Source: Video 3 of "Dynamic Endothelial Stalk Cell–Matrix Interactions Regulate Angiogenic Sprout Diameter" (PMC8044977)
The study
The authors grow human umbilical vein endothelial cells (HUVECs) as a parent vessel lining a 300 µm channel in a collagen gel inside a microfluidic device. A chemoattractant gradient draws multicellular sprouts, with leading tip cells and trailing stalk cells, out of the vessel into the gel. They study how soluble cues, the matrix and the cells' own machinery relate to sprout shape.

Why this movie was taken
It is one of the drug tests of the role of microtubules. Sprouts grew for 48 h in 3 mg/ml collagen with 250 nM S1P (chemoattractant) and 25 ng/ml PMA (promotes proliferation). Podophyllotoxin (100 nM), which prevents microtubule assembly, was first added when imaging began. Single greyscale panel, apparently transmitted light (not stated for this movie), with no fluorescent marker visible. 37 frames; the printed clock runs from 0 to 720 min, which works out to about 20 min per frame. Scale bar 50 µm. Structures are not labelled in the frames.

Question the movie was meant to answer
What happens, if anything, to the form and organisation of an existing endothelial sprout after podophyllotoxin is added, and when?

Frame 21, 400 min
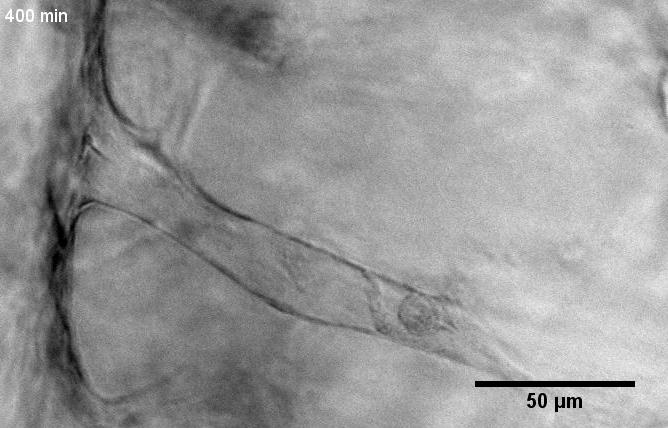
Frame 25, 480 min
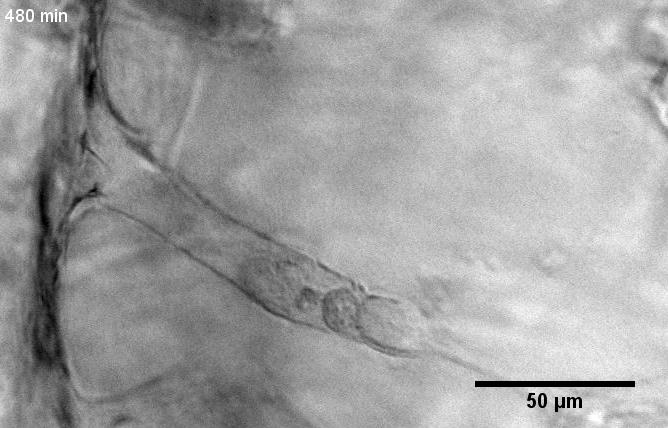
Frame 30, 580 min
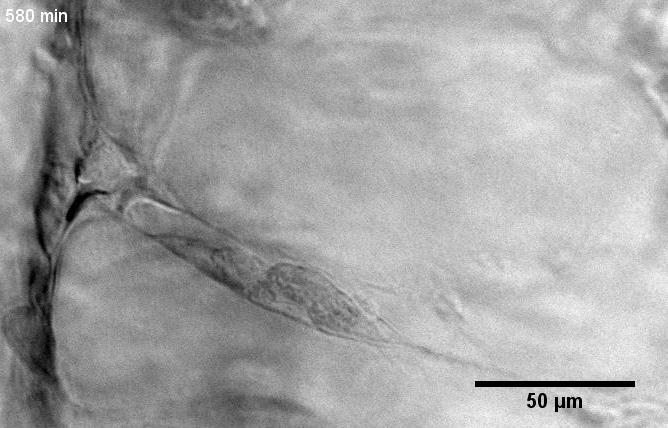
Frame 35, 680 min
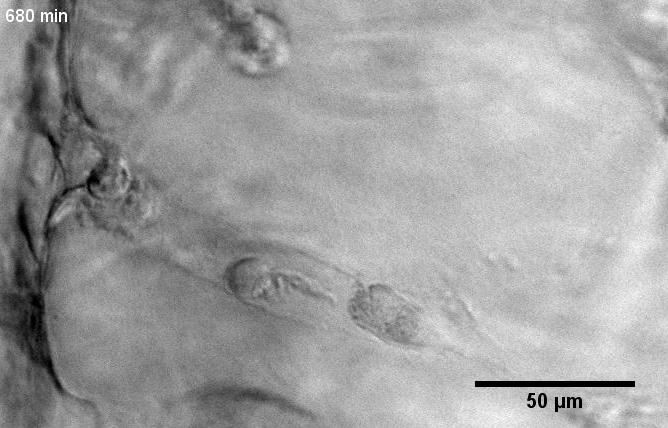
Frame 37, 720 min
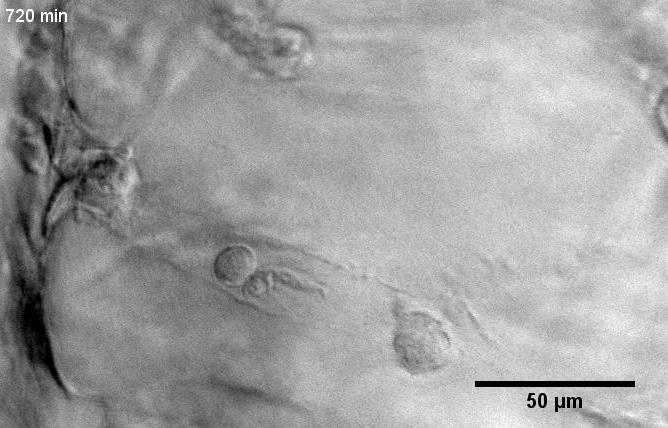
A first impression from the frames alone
The sprout fails in at least two steps: a yield near the base with gel recoil, then separation between the cells. Seen: by 560-580 min the proximal stalk is narrow and a pale pocket with a sharp, curved, vessel-facing end opens next to the base. The earlier notes measured the collagen ahead of the tip springing outward by about 4 µm and the wall moving back by about 2 µm in 560-580 min. At 600 min the neck holds a small twisted refractile remnant and the proximal mass has a rounded rear edge. At 620 min that mass sits against the base, and a new gap separates it from the distal bodies. The drop in tension therefore precedes the visible parting, and the final gap is further out than the first pocket. Inference: the basal link or adhesion to the tunnel wall yields first, the proximal cell then snaps back toward the vessel, and the junction with the distal cells parts second. The background does not predict such an order.

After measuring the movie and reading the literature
Drugged vessel sprout lets go in two steps
In the one sprout filmed with a drug that blocks microtubules, the tightened collagen gel sprang back in two separate jerks about 40 minutes apart; the sprout was seen to part only around the second, and the first showed no opening at the sprout's base in the filmed plane.

This rests on one sprout in one podophyllotoxin movie. No junction marker, z-stack or force test exists, so which bond fails, and why, is untested.

For over nine hours the gel ahead of the tip and the parent-vessel wall draw together: about 14 µm by fixed patches, with about 9 µm late on by tracking a single fleck. The question is how that load is let go.

The first reader was right that the gel recoils before the sprout visibly parts. Between 560 and 580 min the distal gel springs outward 5.05 µm and the wall moves back 2.02 µm, with 10 of 10 patches agreeing at each end; reference gel moves 0.27 µm. Opposite motion, decay with distance and a synthetic control exclude drift and focus. The wall movement, though, only reverses a 1.9 µm pull-in in the interval before.

The two-step idea also survives. After a pause, separation rises again by 3.6 and 2.8 µm over 600-640 min. These are the three largest of 36 steps, the next being 1.1, and fleck tracking gives the same sequence. The visible gap appears with this second event, as the base jumps 5.4 µm toward the vessel. Against this, the second event is mostly wall movement, spread along the visible wall although greatest near the sprout, so neighbouring tissue may contribute.

The proposed site of the first failure does not hold. Had the base yielded, the pocket should have moved away from it. Instead 10 of 11 patches from base to pocket move back together by 4.5-6.0 µm; one poorly matched patch disagrees. A faint pale edge precedes the recoil. The granular bodies further out look compact at 560 min and longer at 580, so I infer loss of pull or grip there, perhaps mere relaxation. Those bodies could not be tracked, and an off-plane basal break is not excluded. The pocket may be a bleb or empty tunnel.

The nocodazole sprout parted too, but its separation crept by no more than 1.3 µm per step; the untreated sprout showed no jump. That is one sprout each, not a comparison of drugs.

The paper reports only disassembly into individual cells; Figure 6 omits podophyllotoxin. The nearest known result is release of collagen as a tip-cell lamellipodium retracts (PMC4763258). What remains new is the timed two-event unloading of a whole sprout: a modest new case. Faster imaging with beads and a junction marker would settle the site.

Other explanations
(1) Basal link yields first (first reader), about 15%. For: neck narrows and the pocket and remnant lie beside the base. Against: base and pocket move together (10 of 11 patches); the pale edge precedes the recoil. An off-plane basal break is not excluded.
(2) The first event is no break, only contraction then relaxation of the middle cells: about 35%, a sub-case of the best explanation. For: bodies compact at 560, longer at 580; wall pulled in +1.9 then released -2.0. No test here separates it from a slip.
(3) One rupture with delayed or creeping release, about 15%. For: one plane, 20-min frames; the second event is mostly at the wall. Against: the pause and the renewed two-ended step, by two tracking methods.
(4) The second event is wall movement driven partly by neighbouring tissue, about 20%. For: the wall moves along its whole visible length. Against: peak near the sprout base, distal gel moves outward in 11 of 11 patches.
(5) The pale pocket is a bleb or fluid-filled tunnel, not a tear: about 60% as its identity. For: bright curved rim like the round bleb of frames 25-27. Not tested.
(6) Cell death loosening the sprout: possible, blebs and granular fragments at 600-720 min; no viability marker. It would explain loss of grip, not exclude two events.
(7) Drift, zoom or focus: under 5%.

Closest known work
Nearest: PMC4763258 (opened, passages): tip-cell "release" in collagen, beads moving away as a lamellipodium retracts, attributed to broken cell-matrix bonds with fibre recovery. Same kind of recoil. Left as new: whole-sprout scale, a microtubule drug, and two timed unloading events with parting around the second.
PMC8044977 (source, opened): same movie and outcome; no mechanics or order.
PMC6946139 (opened): matrix displacement around sprouts, gradual relaxation after cytochalasin D; no microtubule drug or two-step failure.
PMC7265309 (opened): dendritic cells fragment in collagen after nocodazole, with overactive contractility; single cells.
PMC5803861 (opened): plocabulin makes HUVECs retract, round and bleb, and disrupts networks; no gel mechanics.
PMC9234334 (opened, opening passages only): combretastatin on HUVEC networks.
PMC2705188, PMC7303175 (not opened, abstracts): microtubule loss activates RhoA/myosin contraction.

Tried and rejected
First patch search (14 px) saturated at the jump; widened. Tracking inside the distal cell bodies failed, so the slip site is inferred from where opening is absent. An axial kymograph was confused by shape change. First pocket measurement had 3 patches with an outlier; repeated with 11. Drift, zoom, defocus rejected. Video 1 scale-bar detection failed twice, so its steps are in pixels with an approximate scale. Searches for sprout ablation/recoil and Rho-driven capillary collapse gave no closer paper.

